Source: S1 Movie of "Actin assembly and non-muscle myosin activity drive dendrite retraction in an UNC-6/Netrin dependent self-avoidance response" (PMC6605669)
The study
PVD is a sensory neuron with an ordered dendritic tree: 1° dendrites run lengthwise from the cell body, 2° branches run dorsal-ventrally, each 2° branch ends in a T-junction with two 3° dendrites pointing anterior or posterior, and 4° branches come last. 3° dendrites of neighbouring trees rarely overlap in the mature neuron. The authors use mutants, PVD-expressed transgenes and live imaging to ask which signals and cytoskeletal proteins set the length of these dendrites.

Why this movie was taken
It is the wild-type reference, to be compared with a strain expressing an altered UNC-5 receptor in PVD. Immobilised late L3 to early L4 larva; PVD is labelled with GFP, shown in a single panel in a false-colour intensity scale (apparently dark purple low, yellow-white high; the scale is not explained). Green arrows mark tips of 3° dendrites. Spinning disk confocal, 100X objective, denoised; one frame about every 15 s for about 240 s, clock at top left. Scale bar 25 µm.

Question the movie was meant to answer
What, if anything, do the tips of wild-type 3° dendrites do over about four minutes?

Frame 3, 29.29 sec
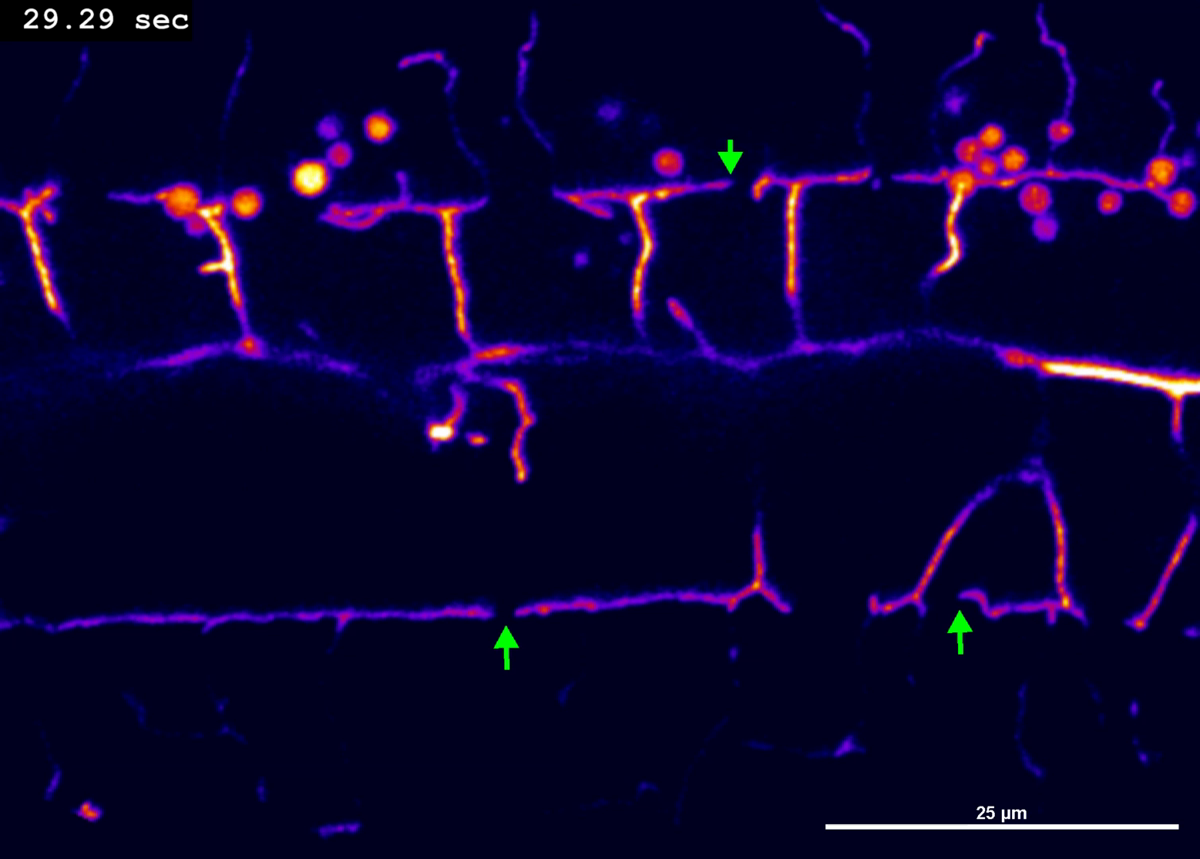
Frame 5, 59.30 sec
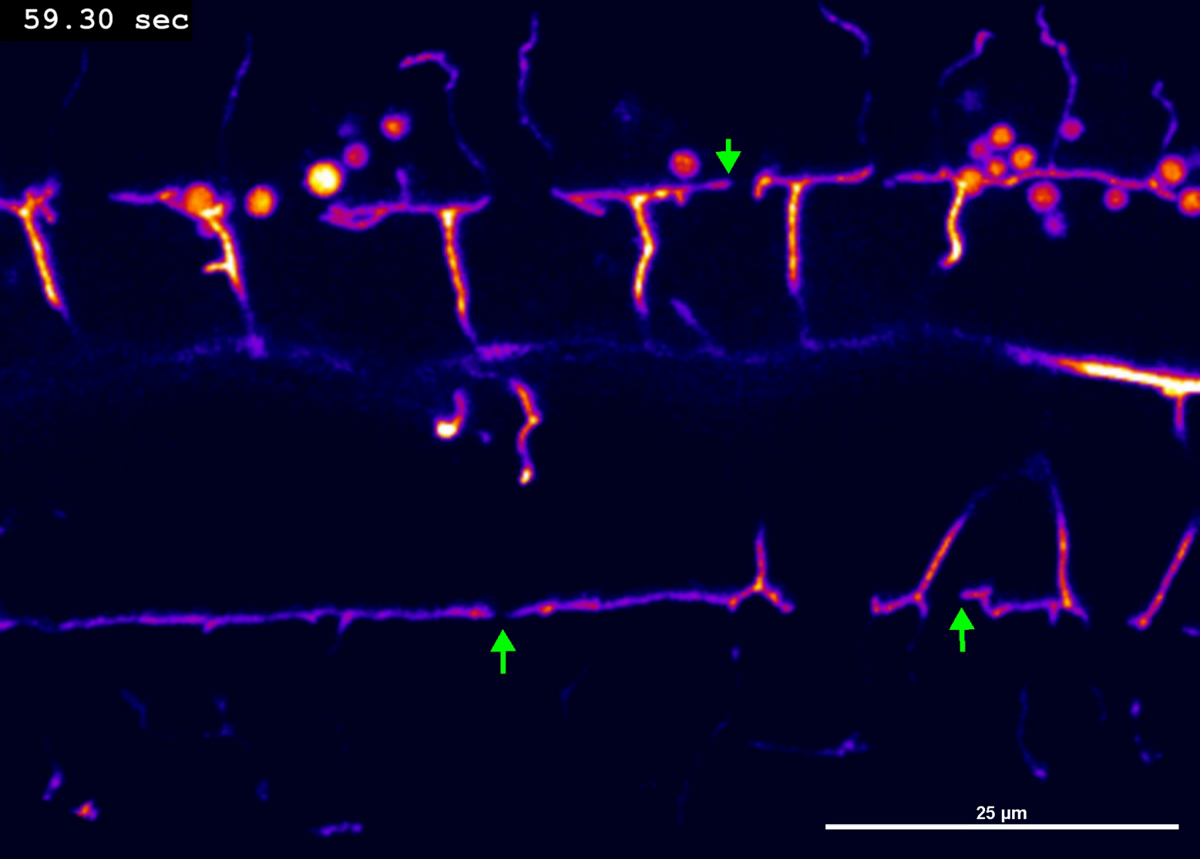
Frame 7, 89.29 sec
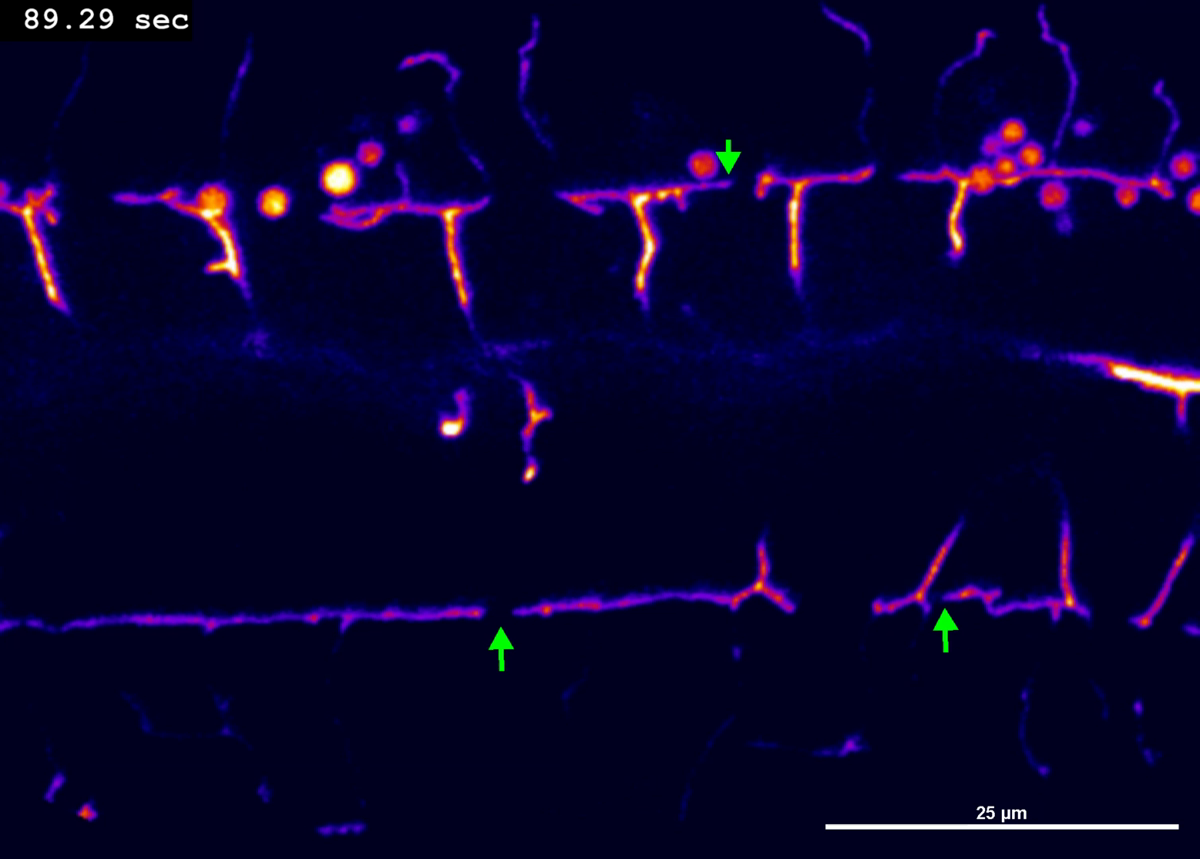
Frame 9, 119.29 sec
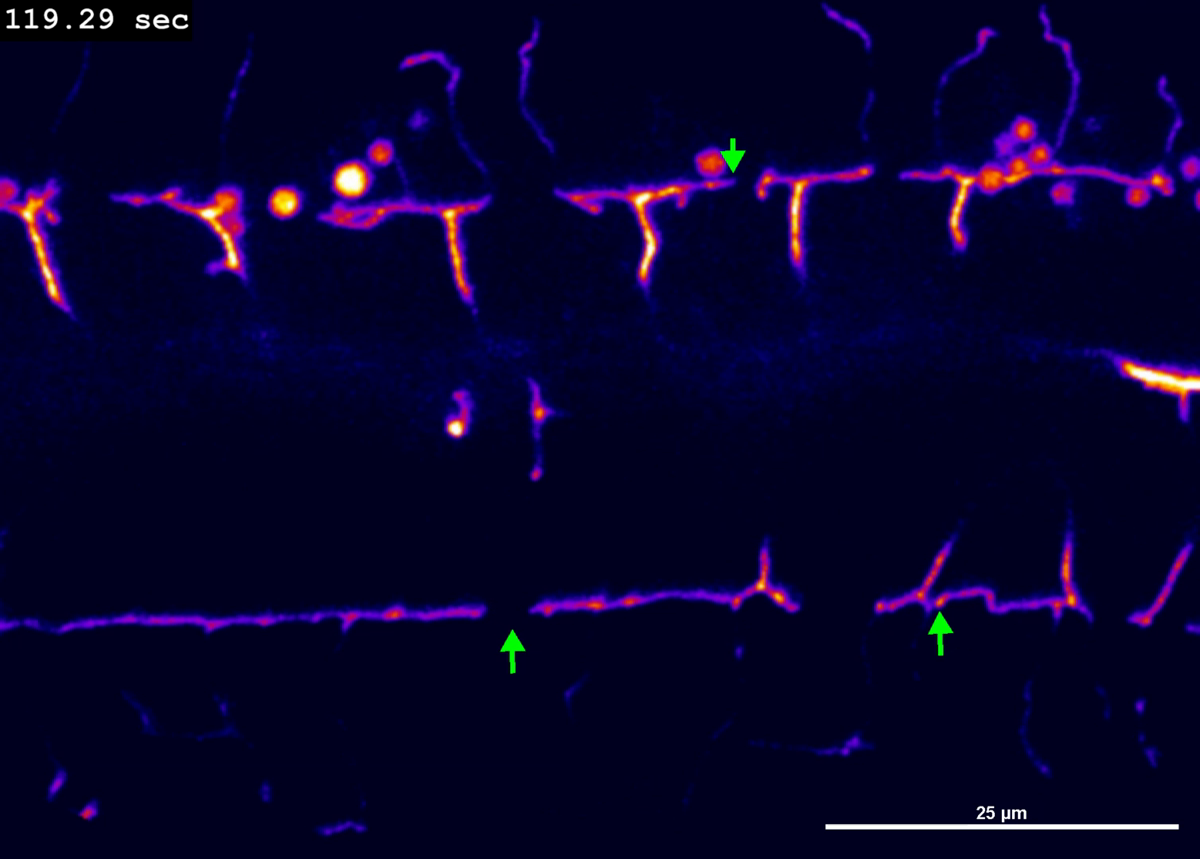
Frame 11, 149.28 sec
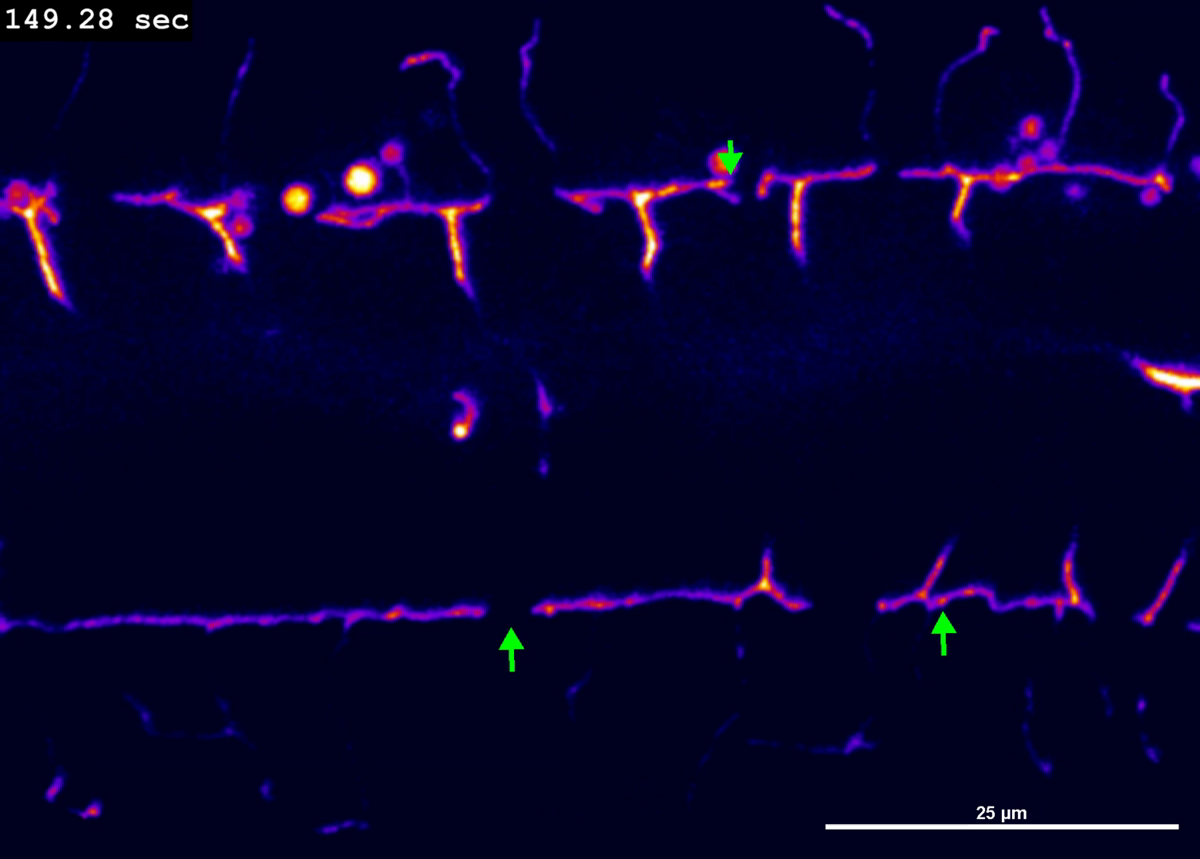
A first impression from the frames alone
Both 3° tips withdraw in sequence after close approach, and the one that had barely moved goes first. The frames show one arm approaching to about 1 µm or less by 59 s. The static neighbour then shortens first, the advancing arm follows over 74-119 s, and the gap stays at about 3-3.5 µm to the end. A spontaneous stall of the active tip would not predict that its inactive partner also withdraws. Inference: a signal acting on both membranes, perhaps after a touch too thin or brief to resolve, followed by a refractory period of at least two minutes. Two chance retractions remain possible in a single event.

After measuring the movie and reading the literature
Two facing dendrite tips back off in turn
At one gap in one living worm, a growing nerve-branch tip came to within about a micrometre of a nearly still neighbour; the still tip shortened first, the growing tip withdrew in the next frame or two, and the gap stayed open for the remaining two minutes.

The tests that would show a shared signal (many tip pairs against random pairs, fast 3D imaging, netrin-pathway mutants) cannot be run on these files. What follows is one event at 1 of 3 marked gaps.

Two 3° tips face each other across the lower marked gap. After local drift correction, the right tip grew 1.4 µm toward the left one in 74 s, while the left tip stayed within about 0.1 µm. Between 59 and 74 s the left tip lost 0.45 µm, then 0.3 µm more by 104 s; its usual step scatter is 0.06 µm. The right tip shortened only after 74 s and had lost its whole advance by 119 s. The left tip goes first at 4 of 4 thresholds, but by only one or two frames, so the real lead could be anything from just above zero to about 30 s.

The step runs against sample drift, and puncta inside each shaft give the same sequence. Several measurements weaken the claim. The lasting left loss is 0.9 µm against the shaft but about 0.5 µm against its punctum, and by the punctum the tip regains a little near the end. Landmarks disagree about drift, so the tissue stretches. A nearby tip made a reversible 0.45 µm jump on its own.

Contact was not seen. The gap at closest approach was 0.8-1.2 µm by threshold, and about 0.4 µm at the faintest signal by eye. A fine or brief touch cannot be excluded.

The source paper has the main idea: 3° branches retract after mutual contact, and S1 Fig draws both tips withdrawing through reciprocal UNC-6, UNC-40 and UNC-5 signalling. Fig 1E has a trace peaking near 75 s, probably this advancing tip. S5 Fig plots only gap width, with contacts of several minutes. I did not find the partner's withdrawal or the order. The earlier PVD papers could not be opened.

No other movie repeats it: S2 has one near approach with slight reopening, S4 is too slow and dim, and S3 was only looked at. In the same movie the lower-right tip reached its neighbour and stayed near it, so meeting does not always cause withdrawal in the time recorded.

The best reading is ordinary reciprocal self-avoidance with an unresolved touch (about 0.55). Two coincident spontaneous retractions remain a serious rival (about 0.35). A refractory period is not shown. The static side going first is a lead for faster imaging, not a result.

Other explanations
(a) Two independent retractions that coincided, about 0.35. For: saltatory extension and retraction is normal in wild type, a nearby tip jumps back 0.45 µm spontaneously, and there is one event. Against: the left tip made no other comparable step in 17 frames.
(b) Focus or drift artefact, about 0.03. Against: the step opposes drift, near-tip shaft brightness does not fall, and punctum references give the same sequence. For: the volume does drift in focus (1° and 2° branches fade), and it is not known whether frames are single planes or projections.
(c) Repulsion at a distance by a diffusible cue, without touch, about 0.07. Not separable from an unresolved touch at 15 s per frame.
(d) Mechanical recoil or local body stretch, small, not tested. Against simple recoil: the left tip shortens over 45 s while the right is still extended at 74 s.

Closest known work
Nearest: PMC6605669 (source paper, opened): same neuron and movie, reciprocal contact-dependent retraction of both sister tips, and probably this advancing tip's trace in Fig 1E. What is left as new: the partner tip's withdrawal and its place in the order, in one event.
PMC4169376 (opened, passages): kpc-1/furin, PVD self-avoidance, 2° growth and retraction speeds; no tip-pair order in the passages returned.
PMC13246438 (opened, passages): stochastic PVD growth and retraction; supports the chance rival; no tip-pair order in the passages returned.
PMC11333003 (abstract only): kpc-1 3'UTR and mRNA at contact points between sibling dendrites.
Smith 2010 and 2012, the earlier PVD time-lapse and netrin papers, were not found open; they may already describe this.

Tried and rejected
Drift and threshold choice were tested and do not remove the event or its order. Defocus is unlikely from brightness, but edge width was too noisy to help. Bleaching was not tested separately; near-tip shafts did not dim. Threshold 100 and some values at 120 (left tip frame 8, right values) were false edges on residual arrow or noise pixels and were not used. The first registration script failed. S2 kymographs in checks missed or masked the gap and were replaced by a check. S4 kymographs mainly showed overlaid arrows; crops in a check were too faint for ordering. No random-pair test is possible with one event.

